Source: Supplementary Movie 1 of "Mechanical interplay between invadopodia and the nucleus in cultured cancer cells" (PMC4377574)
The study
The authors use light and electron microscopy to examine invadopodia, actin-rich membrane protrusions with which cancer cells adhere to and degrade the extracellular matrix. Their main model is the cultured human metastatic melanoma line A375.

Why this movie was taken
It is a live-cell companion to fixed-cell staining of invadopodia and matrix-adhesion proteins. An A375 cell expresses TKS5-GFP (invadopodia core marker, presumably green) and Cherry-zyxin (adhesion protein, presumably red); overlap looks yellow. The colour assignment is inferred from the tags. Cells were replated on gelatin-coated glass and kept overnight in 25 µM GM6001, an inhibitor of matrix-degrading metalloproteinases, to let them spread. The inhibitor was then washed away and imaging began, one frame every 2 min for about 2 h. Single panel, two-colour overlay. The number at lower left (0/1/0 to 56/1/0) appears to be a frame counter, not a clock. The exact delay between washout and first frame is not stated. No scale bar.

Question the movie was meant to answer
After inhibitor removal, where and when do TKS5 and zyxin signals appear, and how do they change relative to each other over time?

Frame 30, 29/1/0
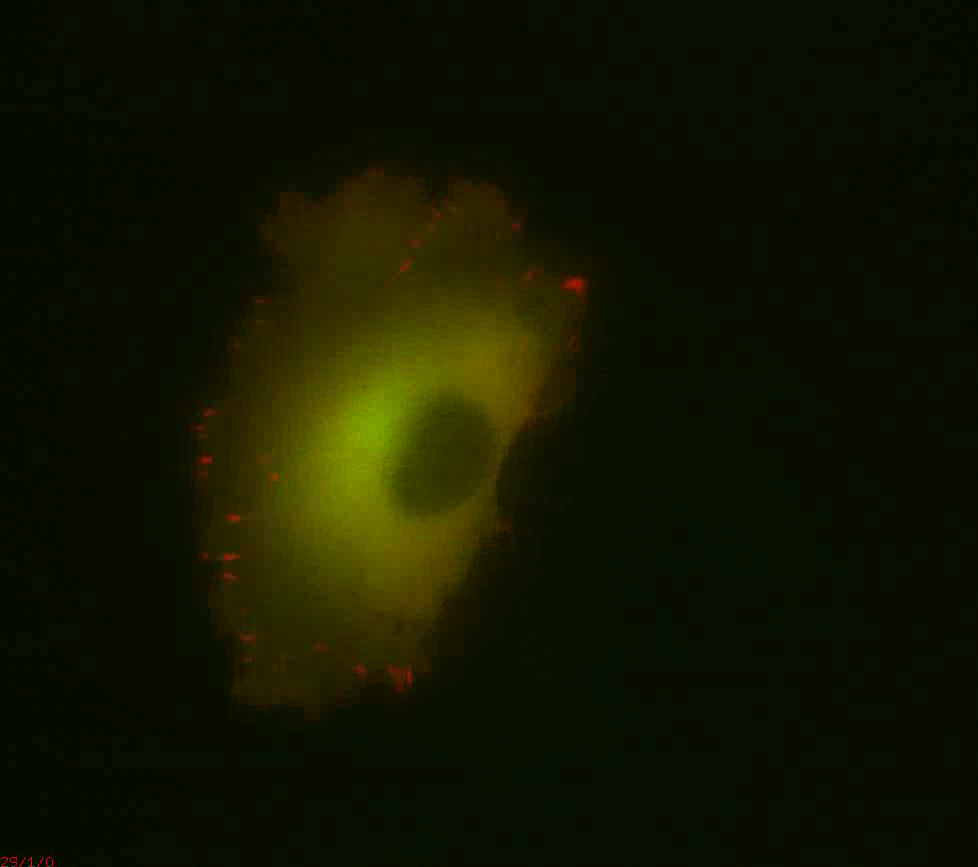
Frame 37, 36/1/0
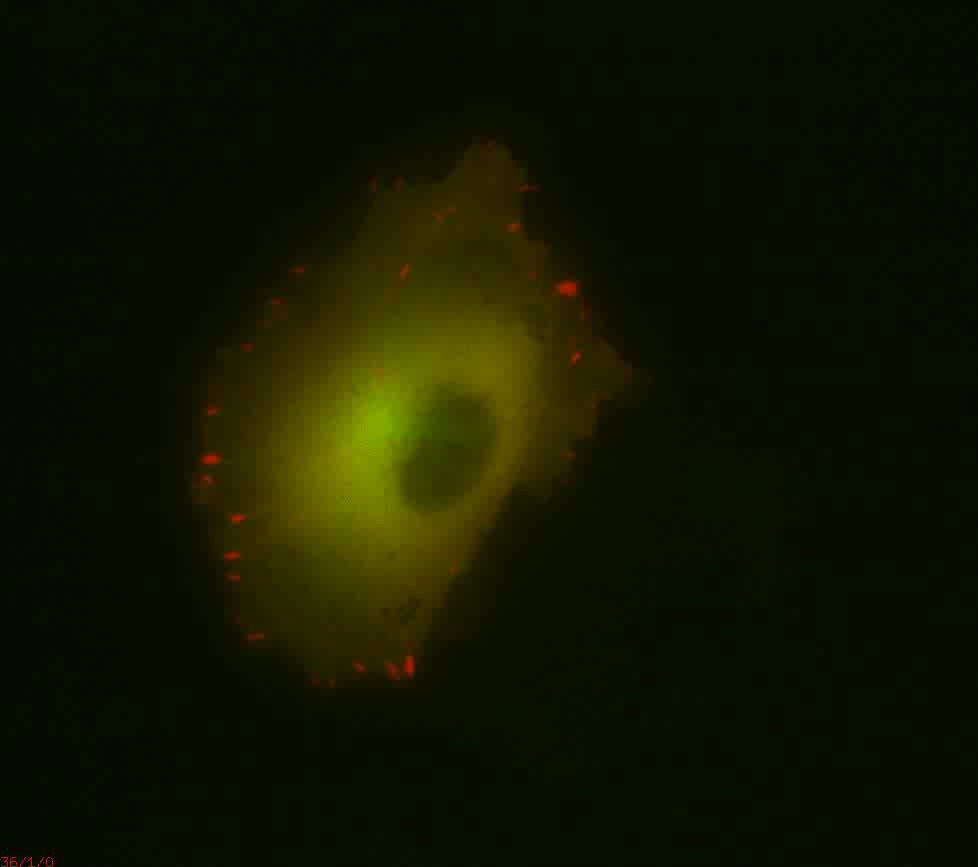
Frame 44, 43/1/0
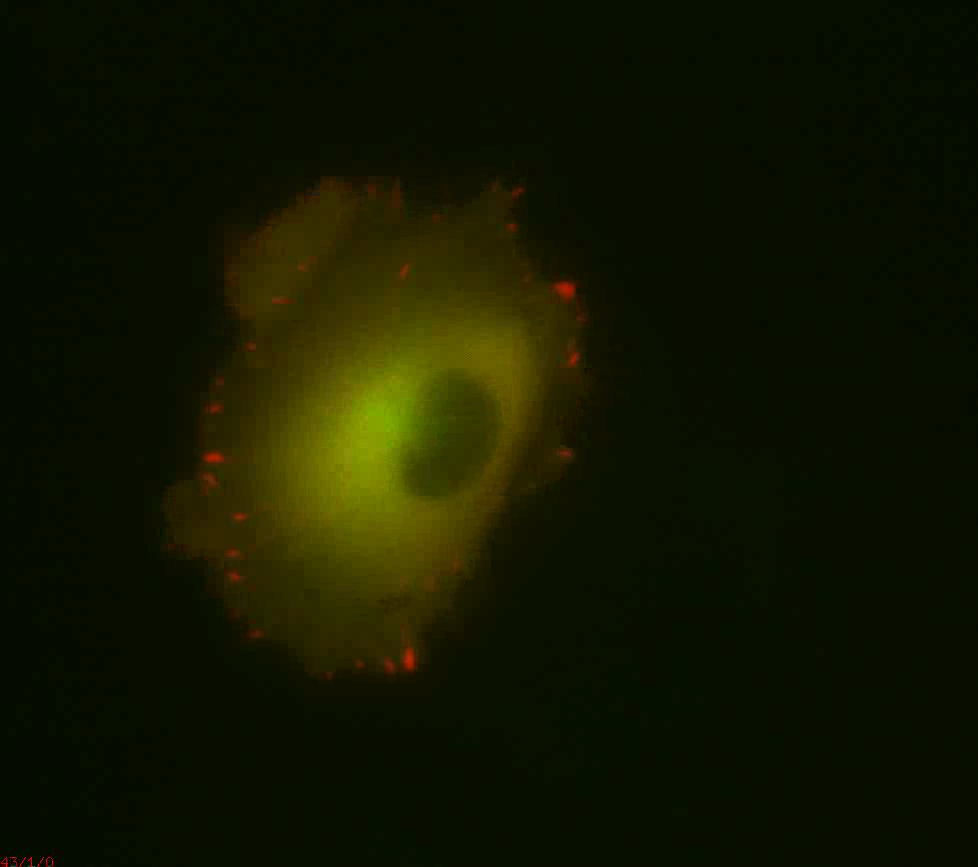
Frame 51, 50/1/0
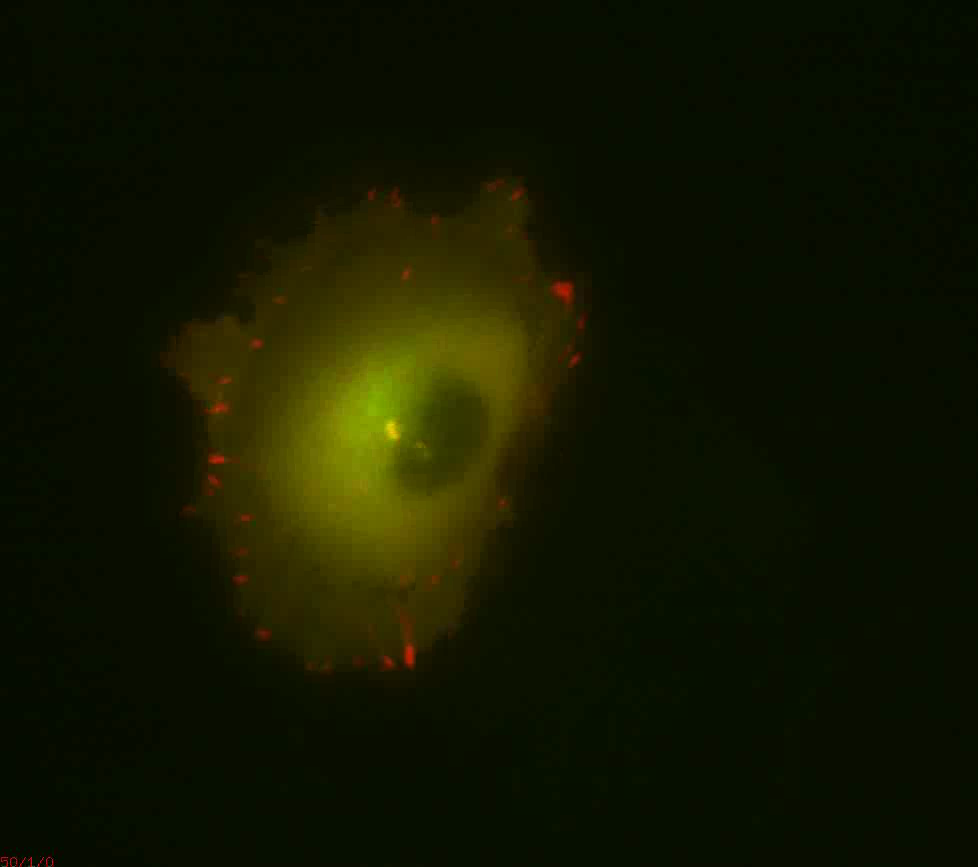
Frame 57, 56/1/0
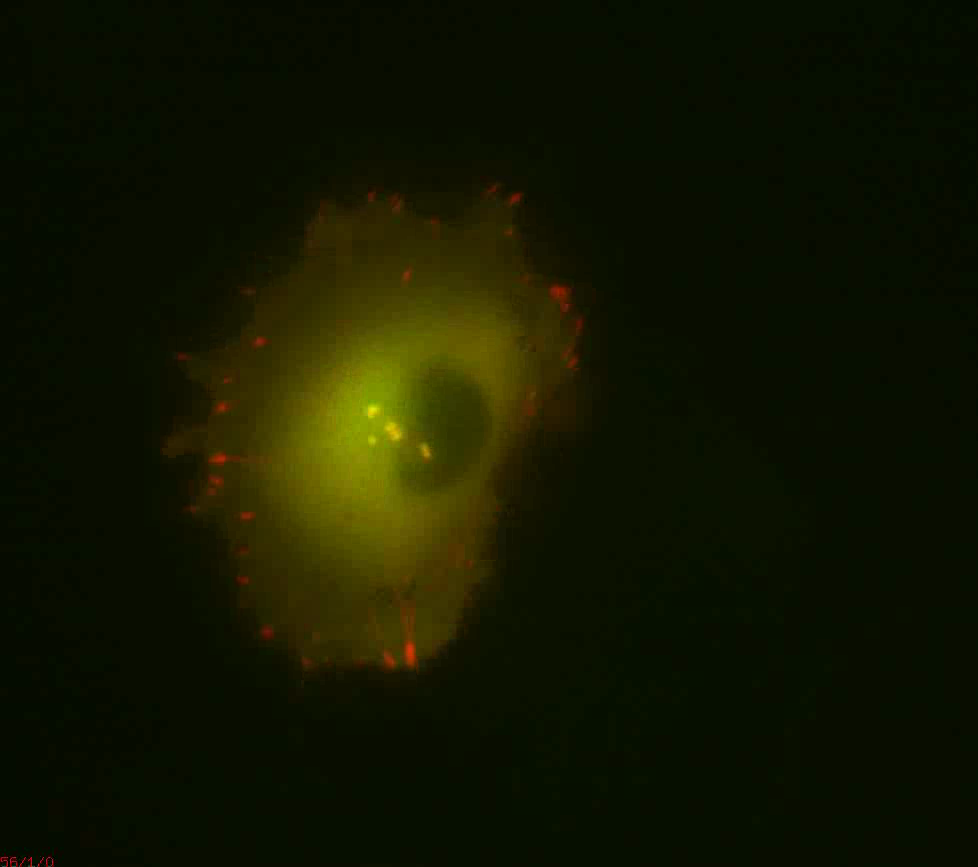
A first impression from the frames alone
A probable invadopodium vanishes in both channels and returns at the same place. Frames: the site is faint at frame 45, distinct by 47, strong at 49-50, weak at 51, almost gone at 52, and returning from 53 to 57 at nearly the same position. Inference: something outlasts the visible TKS5 and zyxin, such as a pit in the gelatin, a membrane invagination, residual integrin or a lipid patch. A site defined by previously degraded matrix would be a form of substrate memory. Alternatively, the ventral membrane beneath the nucleus may move briefly out of focus.

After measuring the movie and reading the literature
An invadopodium dims and comes back in place
In one melanoma cell, a tiny matrix-digesting foot under the nucleus almost disappeared for a few minutes and then brightened again within a few pixels of the same place; similar feet in one other filmed cell dimmed and recovered too, but the cause, flicker, movement out of view or a remembered site, was not tested.

What could not be tested comes first. Whether the structure was truly lost, moved out of the focal plane, or was recalled by a mark in the matrix needs a z-stack, a gelatin, integrin, lipid or protease signal, and many sites. None of these is available, so the cause is open.

Invadopodia are small actin-rich feet that melanoma cells push into the matrix. Here TKS5 marks the core and zyxin the adhesive ring. Two sites appear at frame 45, one beside the nucleus (A) and one within its outline (B). B rises to frames 49-50, falls to about a tenth of its peak at frame 52 and recovers by frame 57. At its minimum it is barely above empty nucleus (0.83; empty positions up to 0.49, the same site earlier up to 0.63). It returns 2.7 pixels away, against 38 pixels between sites. That is one event at 1 of 2 sites in one cell. The stage is still and the whole image keeps its sharpness. Colour is stored in coarse blocks, so "both channels together" is weak evidence.

I favour a fluctuating, persisting structure, at about 60%. Complete loss was shown at 0 of 5 sites in two cells. Site A dips twice to about 40% and recovers. In Movie 8, 3 of 3 strong actin cores in one cell dim to roughly 10-25% of peak over about 10-25 minutes and recover with their arrangement intact, after the washout marked in Supplementary Figure 6. Movie 7 shows no obvious dip.

Several results count against this reading. B's remnant lay 5-8 pixels off at frames 51-52, and the nuclear edge estimate stepped by about 7 pixels between the same two frames. The three cores in Movie 8 dim roughly together, and one almost reaches noise. Both facts suit local membrane movement, which I put at 22%. Tracking in Movie 8 was confined to a small window and saturation was not checked. True loss with site memory gets 13%.

The paper describes rings leaving cores over hours in fixed cells and "new" invadopodia after drug washout. In the passages and figures I read, it does not describe a minute-scale dip and return. The nearest paper opened, on melanoma invadopodium dynamics (PMC10006204), gives lifetimes of minutes to hours. The memory idea is already in the title of a podosome paper (PMC4828691) that I could not open; I saw that title in a citing paper.

Conclusion: the dip and return are confirmed in one cell, the memory inference is untested, and interest is modest.

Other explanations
(1) Local movement in z or sideways of the ventral membrane or core beneath the nucleus: about 22%. For: widefield imaging, displaced remnant, nuclear-edge step between f51 and f52, near-synchronous dimming of 3 of 3 cores in Movie 8. Against: peripheral adhesions steady, A brightens at f51 as B falls, light is lost from an 11-px disc and not just blurred. Needs a z-stack. (2) True disappearance and re-formation at a marked site: about 13%. For: B near background at f52, return within 2.7 px (n=1). Against: residual signal, one frame at minimum, graded dips at A; no channel in which a mark could be seen. (3) Codec or display artefact as sole cause: about 3%. Dip spans several frames and falls between keyframes; compression may exaggerate red-green synchrony and the remnant's displacement. (4) Whole-field focus or stage drift: <2% for Movie 1; adhesions and drift measurement speak against it. (5) An unrelated new invadopodium landing there: not tested statistically, n=1.

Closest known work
Nearest paper opened: PMC10006204 (passages), live melanoma invadopodia with lifetimes from minutes to hours; same structure and tumour type, but no same-site dip-and-return in the passages found. What is left as new is only a minute-scale, near-complete dip and return of a TKS5/zyxin site, n=1. Nearest idea, not opened: PMC4828691 (not in the collection), 'Metalloproteinase MT1-MMP islets act as memory devices for podosome reemergence', title seen in the reference list of PMC10494930 (opened in passages), which describes MT1-MMP in podosome-associated islets; differs in cell, structure and label. PMC3562466 (not in the collection), podosome composition and oscillations, title seen in PMC12364889 (opened in passages); same general kind by title. PMC8786978 (opened in passages): invadopodium protrusion-retraction cycles, by modelling. PMC5342596 (opened in passages): melanoma invadopodium life cycle, nothing on same-site return. PMC10049710 (opened): no match for islets or memory.

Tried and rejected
Whole-field defocus, stage drift and keyframe jumps as sole cause in Movie 1. Antiphase of sites A and B: zero-lag correlation 0.12 over 12 frames, best 0.64 at one frame lag after scanning lags, too few points to claim. Separate red and green timing at B: not attempted, coarse chroma blocks. Return distance against chance: not run, one event. Fourth tracked point in Movie 8: dropped, tracker left it or it fell to noise. Memory and islet terms gave no match in PMC10049710. A final literature search was refused.

